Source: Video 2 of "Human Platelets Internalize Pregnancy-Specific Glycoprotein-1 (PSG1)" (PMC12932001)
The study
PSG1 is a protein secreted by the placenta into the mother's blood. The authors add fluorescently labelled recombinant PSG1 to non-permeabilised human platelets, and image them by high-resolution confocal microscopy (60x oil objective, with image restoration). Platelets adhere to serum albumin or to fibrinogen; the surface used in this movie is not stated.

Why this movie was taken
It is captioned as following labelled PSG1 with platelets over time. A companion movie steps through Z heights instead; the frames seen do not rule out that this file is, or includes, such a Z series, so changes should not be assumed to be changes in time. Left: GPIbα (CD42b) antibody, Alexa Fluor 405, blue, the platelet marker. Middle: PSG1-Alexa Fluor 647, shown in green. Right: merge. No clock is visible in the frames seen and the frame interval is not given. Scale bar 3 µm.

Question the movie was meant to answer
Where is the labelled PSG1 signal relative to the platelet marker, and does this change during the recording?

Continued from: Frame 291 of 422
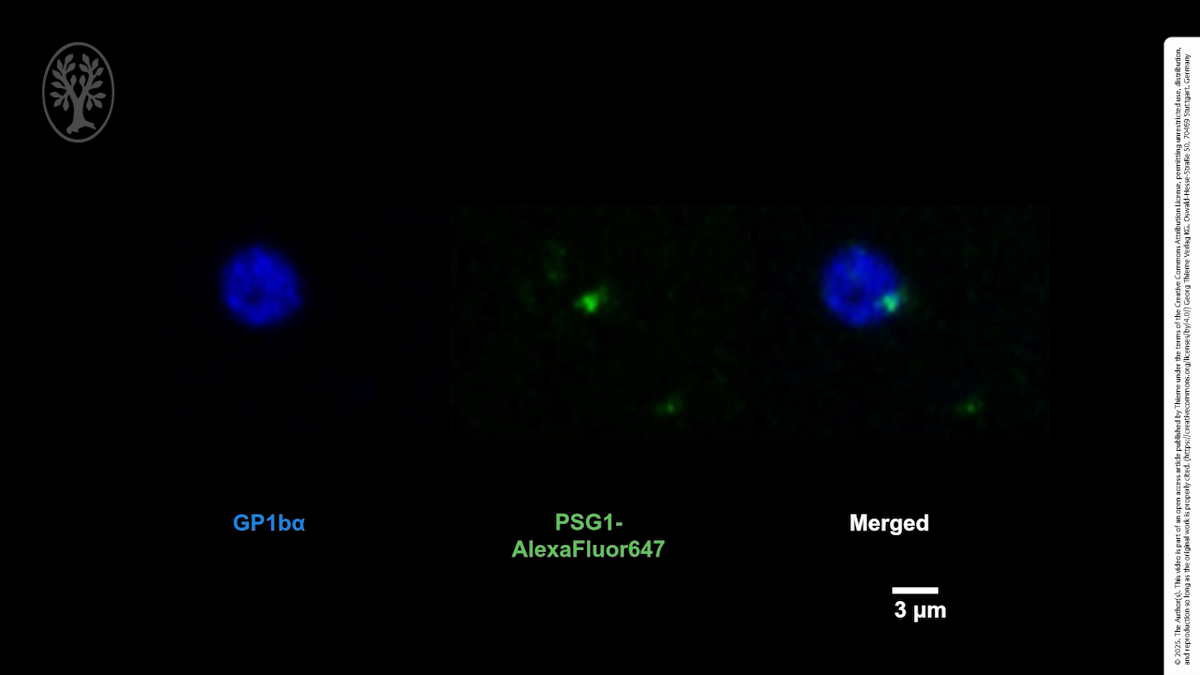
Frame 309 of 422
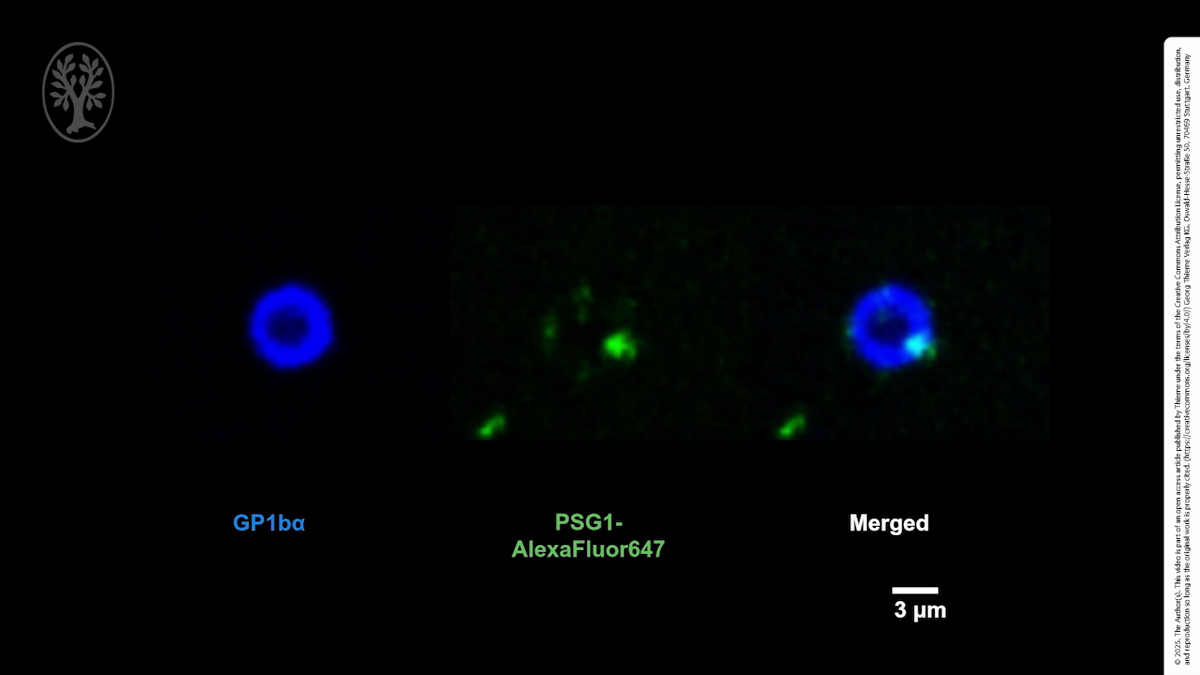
The platelet keeps its dominant PSG1 patch on the same side of the rim while the whole cell shifts by just over 3 µm, and the patch travels almost the same distance and direction. This strengthens the case that PSG1 is attached to the cell, and suggests the platelet slides or drifts more than it spins within the image plane.

GPIbα and PSG1 dim together, then return as a bright closed ring, a strong rim patch and small foci around the edge, with the core still dark. Refocusing near the cell's equator probably explains this. The recovery argues against lasting PSG1 release or bleaching as the main cause of the earlier shrinkage, and does not by itself show new binding.

The distant PSG1 focus fades out, and a brighter, elongated one appears on the platelet's other side, nearly 10 µm from the cell's centre, with at most a trace of GPIbα. It could be another loose vesicle or aggregate, or the same one carried by fluid; the frames show no link to the platelet.

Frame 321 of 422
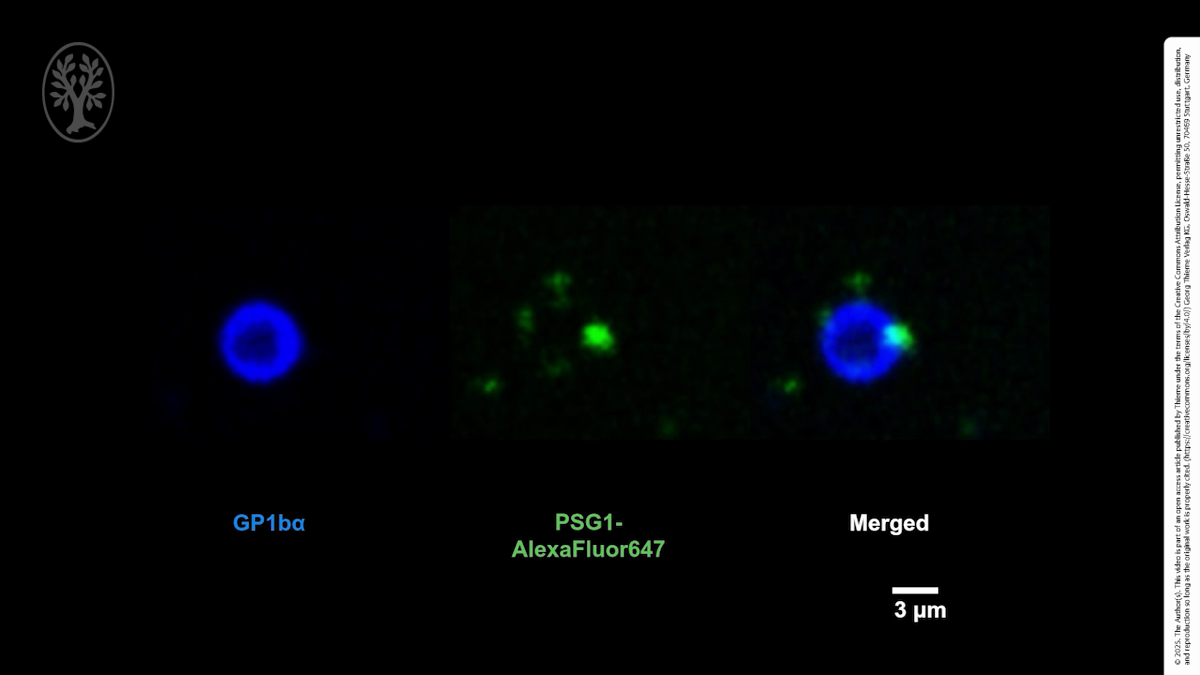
The platelet keeps its PSG1 in a fixed surface pattern, as if the protein sits in stable patches and is carried along with the cell. The bright patch and the three small foci around it all shift about 1.7 µm in nearly the same direction, broadly keeping their spacing. The GPIbα ring moves about 2.2 µm on a different course. Foci on opposite sides of the cell are displaced the same way relative to the ring, which rotation would not do. Movement between sequentially recorded channels therefore probably explains why one focus now appears clear of the membrane, rather than PSG1 leaving it. The ring stays closed and its core dark, with no sign of uptake.

The distant particle dims, changes shape and comes about 2 µm closer to the main patch, probably by drifting and tumbling. A faint GPIbα haze travels beside it, and a second haze lies by a new weak PSG1 focus. GPIbα now accompanies each loose PSG1 particle, as small platelet-derived vesicles would show, though antibody stuck to debris is possible.

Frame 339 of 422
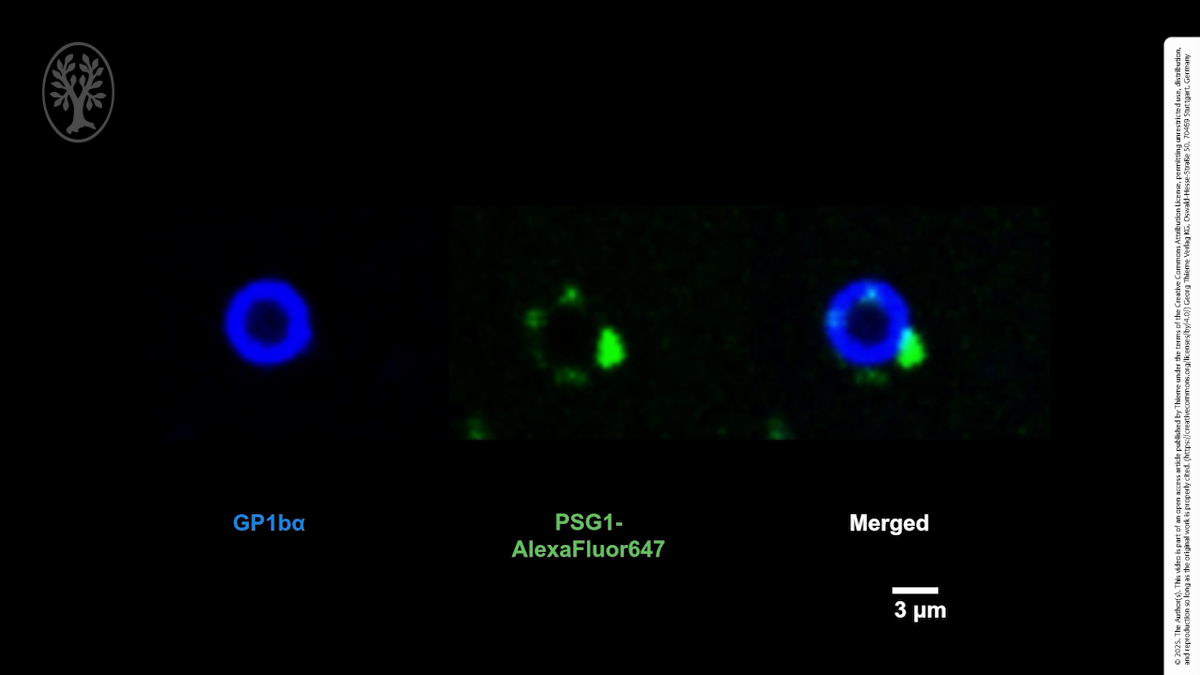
The platelet is still carrying PSG1 in the same four-part pattern on its rim, which suggests clustered binding sites that stay put. The main patch and three smaller foci shift together by roughly 1 µm. Meanwhile the main patch lengthens along the edge and the GPIbα ring shows a clearer core, so the plane has probably settled nearer the equator. Similar growth reversed earlier, so this need not be new binding. Even so, the main site is now at least three times as bright as the brightest rim site in comparable near-equatorial sections at frames 176–183, while the rest of the rim has gained less than twofold. PSG1 may be building up there, or the cell may have tilted a large patch into view. GPIbα bulges slightly, by about 0.3–0.4 µm, at the same site, so the patch may cover a small protrusion or an attached vesicle.

The upper focus passes from outside the ring to its inner border, which alone could look like uptake. However, the lower focus moves outward at the same time, so offset between channels explains both better. The PSG1-poor core even looks darker than the surroundings, as if the cell interior excludes the protein, although image restoration can produce dark halos.

The distant particle moves about 3 µm away from the platelet, turns rod-like and fades near the field edge. Faint GPIbα haze stays with it, and with a second weak PSG1 particle on the platelet's other side, favouring platelet-derived vesicles.

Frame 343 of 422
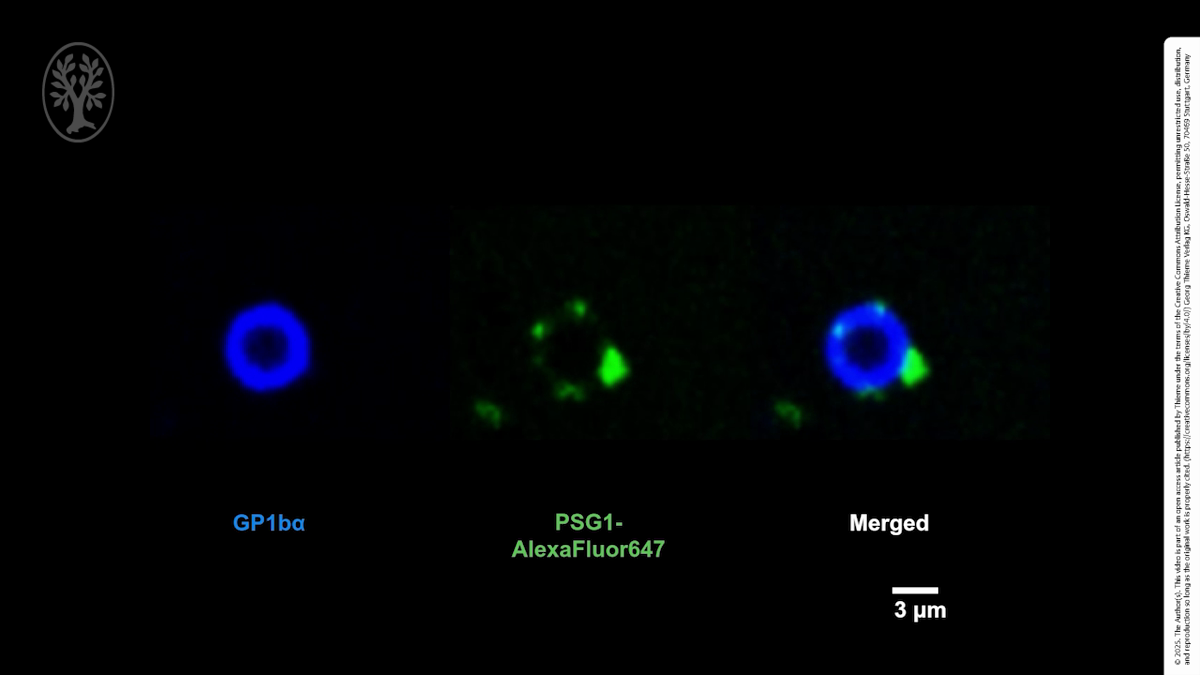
The platelet still holds PSG1 at the same few sites on its rim, and those sites now line up better with its membrane. The GPIbα ring shifts about 1.6 µm, while the PSG1 patch and three smaller foci move roughly 1 µm the same way. The upper focus therefore goes from the ring's inner border to its outer edge, and the lower one, previously clear of the ring, now touches it. This reversal supports channel offset over exchange between surface and interior. All four sites now lie on or against the ring around a PSG1-poor core, as surface-bound clusters should.

The foci also shift slightly clockwise relative to one another, so the platelet may be turning a little while it slides, though this is near the limit of what can be judged.

The distant PSG1 particle returns from the field edge, moving over 1 µm in nearly the opposite direction to the platelet. It is probably drifting freely; the very faint GPIbα haze nearby cannot settle whether it is a vesicle or an aggregate.

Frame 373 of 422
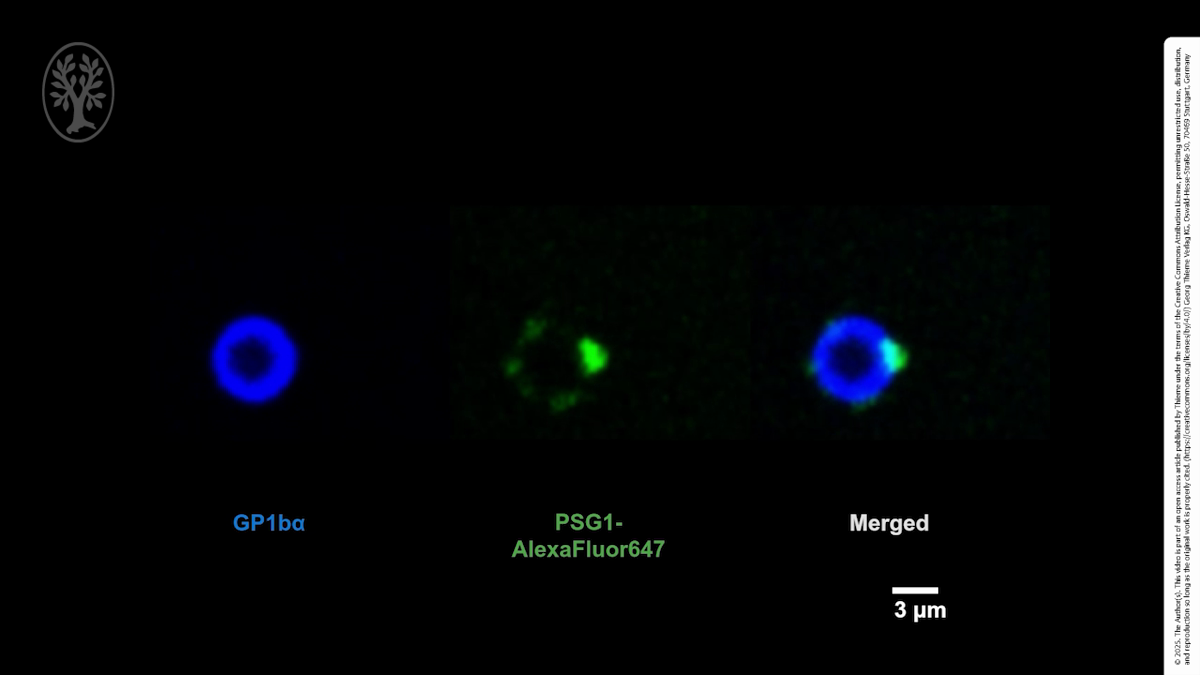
The platelet turns as it slides, and its PSG1 pattern turns with it, as expected if the clusters are fixed to the cell. The main rim patch and the three smaller foci all swing counterclockwise by roughly 30–35°, mostly late in the interval, with similar spacing, while the GPIbα ring shifts just over 1 µm. Channel offset can displace a pattern but not rotate it, so this is stronger evidence for attachment than the earlier sideways shifts. It reverses the slight clockwise turn I suspected, so a loosely held platelet may be rocking.

The main patch now overlaps the ring more, probably through a changed channel offset, and stays nearly as bright, while the core stays PSG1-poor with no sign of uptake. The smaller foci dim and broaden, most likely through refocusing or a slight tilt.

The distant particle brightens, then exits the field. A GPIbα haze brightens with it, though the two lie about 2 µm apart, as expected for an object moving quickly between channels. That favours a platelet-derived vesicle.

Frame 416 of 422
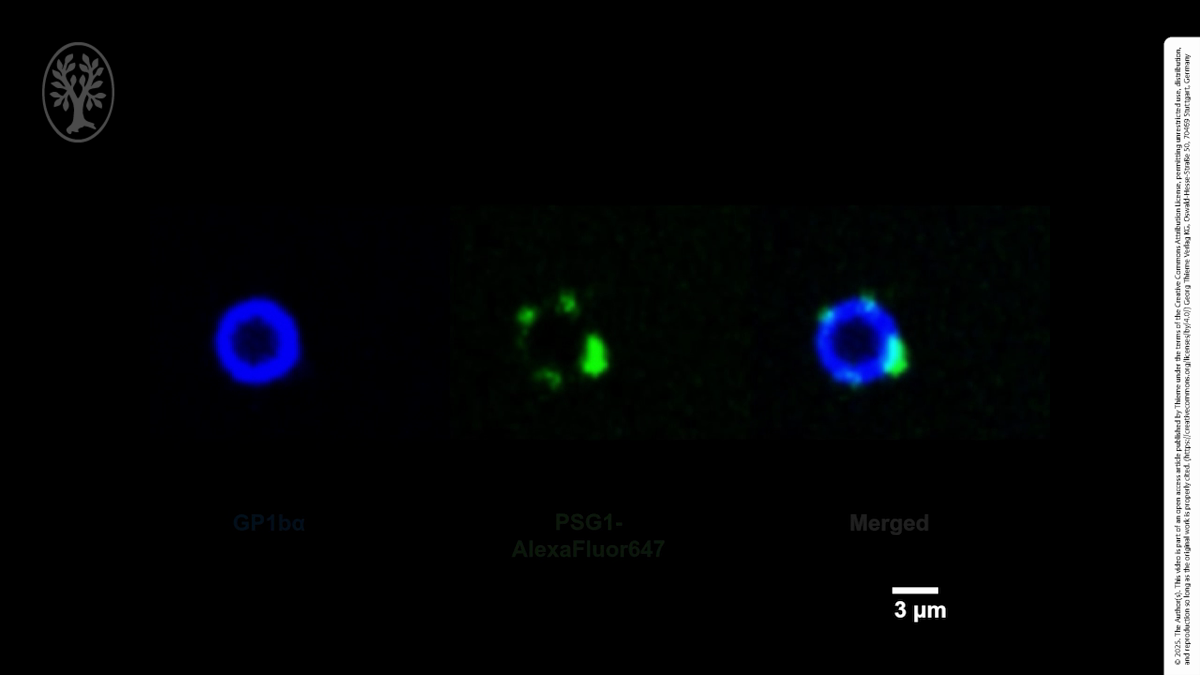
The platelet swings back the other way with its PSG1 aboard, which fits a loosely held cell rocking with clusters fixed to its surface. The main patch and three smaller foci all turn clockwise by about 40°, mostly late in the interval, after the earlier counterclockwise turn. Their spacing is similar at both ends, though between them the main patch changes shape and the small foci blur, so matching them is an inference. The GPIbα ring first shifts about 1 µm one way, then returns and passes its starting point.

Midway the main patch reaches the ring's inner border just as the opposite focus stands clear outside, then both return to the rim: channel offset again, rather than uptake. At the end all four sites lie on or against the ring around a PSG1-poor core.

The small foci sharpen again, as refocusing or tilting back would allow, and the main site stays bright throughout. A slight GPIbα bulge of about 0.5 µm shows again at the main site by the end, so that patch may cover a small protrusion or an attached vesicle. PSG1 remains patchy at the platelet's edge, with no lasting move inward.

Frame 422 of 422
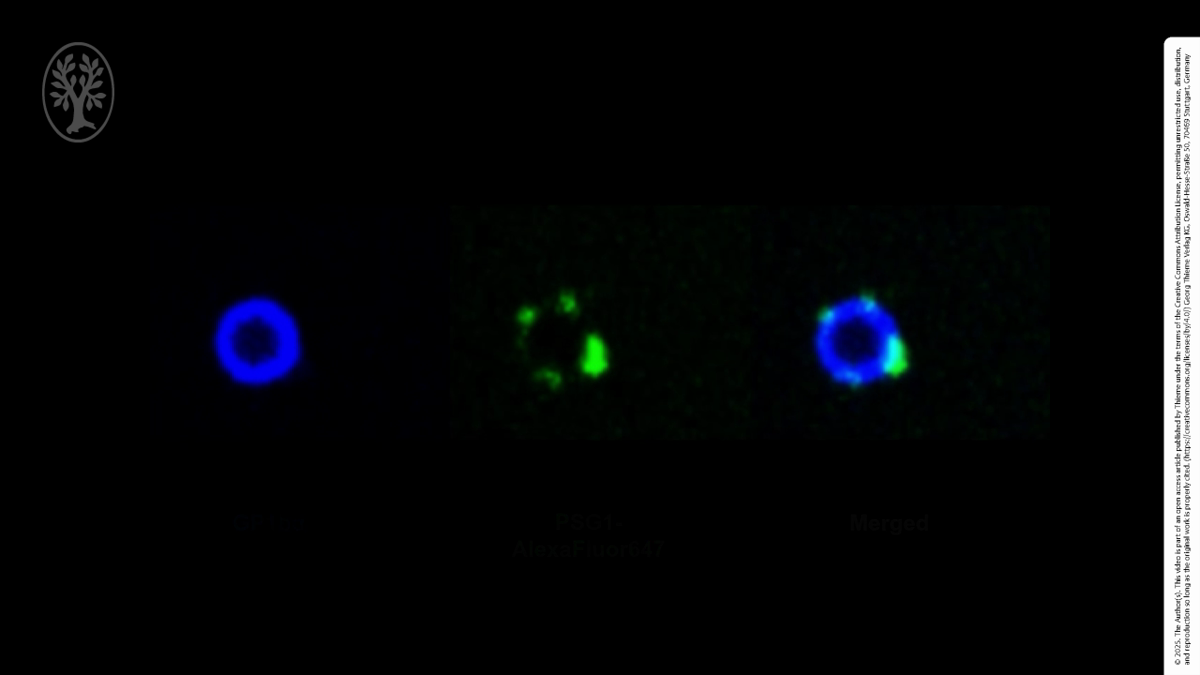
The platelet and its PSG1 do not visibly change. The main patch and three smaller foci stay on or against the closed GPIbα ring, around a PSG1-poor core. The same image is probably being held while the captions fade, so this stillness says nothing about how firmly PSG1 is anchored.

The recording therefore ends with PSG1 at the platelet's edge whenever the plane cuts near the equator, in a few patches that shift and turn with the cell. That pattern fits clustered binding at the plasma membrane, with no lasting inward movement seen. The main site has stayed much brighter since about frame 313 than any rim site in comparable sections near frame 180, so a slow gain of PSG1 at one place is possible, though a cell that rolled to bring a large patch into the plane would look the same. Light microscopy still cannot separate surface membrane from shallow canalicular openings or vesicles just beneath it. αIIbβ3 is not labelled here, so its role as the binding site remains an inference from earlier work.

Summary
The platelet exposes GPIbα over its surface. Added PSG1, a placental protein that reaches platelets from maternal plasma, appears on the same cell as a few discrete patches rather than a continuous coat. The video shows 70 different images, each held for about six frames, with no clock. None repeats, and the plane stays near the equator for most of the last quarter while cell and particles move about, so this looks like a time series with unstable focus rather than a Z series.

At frame 1 GPIbα forms a mottled disc, probably a membrane cap, with one weak PSG1 focus. The cell shows a ring at frame 26 and a disc again at 33; both signals fade almost to nothing by about 120 and return by 129, most likely through changes of focal plane. From about 163–171 PSG1 foci line the rim around a dark core. By 236 one site dominates; it shrinks by 253–291, recovers by 309, and then stays bright to the end. From 309 to 422 the main patch and smaller foci shift with the platelet, and turn with it by about 35° one way (343–373) and 40° back (373–416). The cell stays round, without filopodia or spreading, apart from a slight GPIbα bulge at the main patch.

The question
Partly answered. When the platelet is cut near its equator, PSG1 lies on or close to its GPIbα-marked edge and is scarce in the core (frames 171, 236, 339 and 422). This fits patchy binding at the plasma membrane. Shallow canalicular openings or vesicles beneath the membrane remain possible, and offset between channels, up to about 1 µm, prevents exact colocalisation.

PSG1's brightness and apparent position do change. Focal-plane shifts and platelet movement explain most of the position changes and the reversible fading (1–129, 236–309). No lasting inward movement is visible. However, in comparable near-equatorial sections the main site is at least three times brighter after frame 313 than any rim site at 176–183, while the rest of the rim gains less than twofold and the background hardly changes. That could be slow local accumulation, or a tilting cell bringing a large patch into the plane; the movie cannot separate them. One cell cannot establish what is typical, although the companion Z series also shows discrete PSG1 foci on several platelets.

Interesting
1. One PSG1 patch dominates, stays bright and is carried with the cell (309–422), at a site where GPIbα bulges by about 0.3–0.5 µm in many frames. PSG1 may bind clustered receptors, perhaps αIIbβ3, which it is reported to bind [PMC3585349]; or it may coat a small protrusion, an attached vesicle or a stuck aggregate. Confidence is moderate for attachment and low for the cause. Test by co-labelling αIIbβ3, blocking it, adding a labelled control protein, removing aggregates beforehand, and taking full Z stacks at each time.

2. PSG1-positive particles drift away from the platelet (279–362), with faint GPIbα haze beside them in most images. They are probably platelet-derived vesicles that carry PSG1, although aggregates that also bind antibody remain possible. Confidence is low to moderate. Test by imaging PSG1 and antibody without platelets, and by flow cytometry of vesicles with CD41 and a membrane dye.

3. The platelet stays round and seems to rock or slide, so it may be loosely attached. In earlier work PSG1 reduced platelet adhesion and spreading on fibrinogen, but platelets also spread poorly on albumin alone [PMC3585349], so the surface, the cell's resting state or stage drift may be responsible here. Confidence is low, because no untreated cell is shown. Test by comparing spreading on albumin and fibrinogen with and without PSG1, using fiducial beads and simultaneous channel capture.

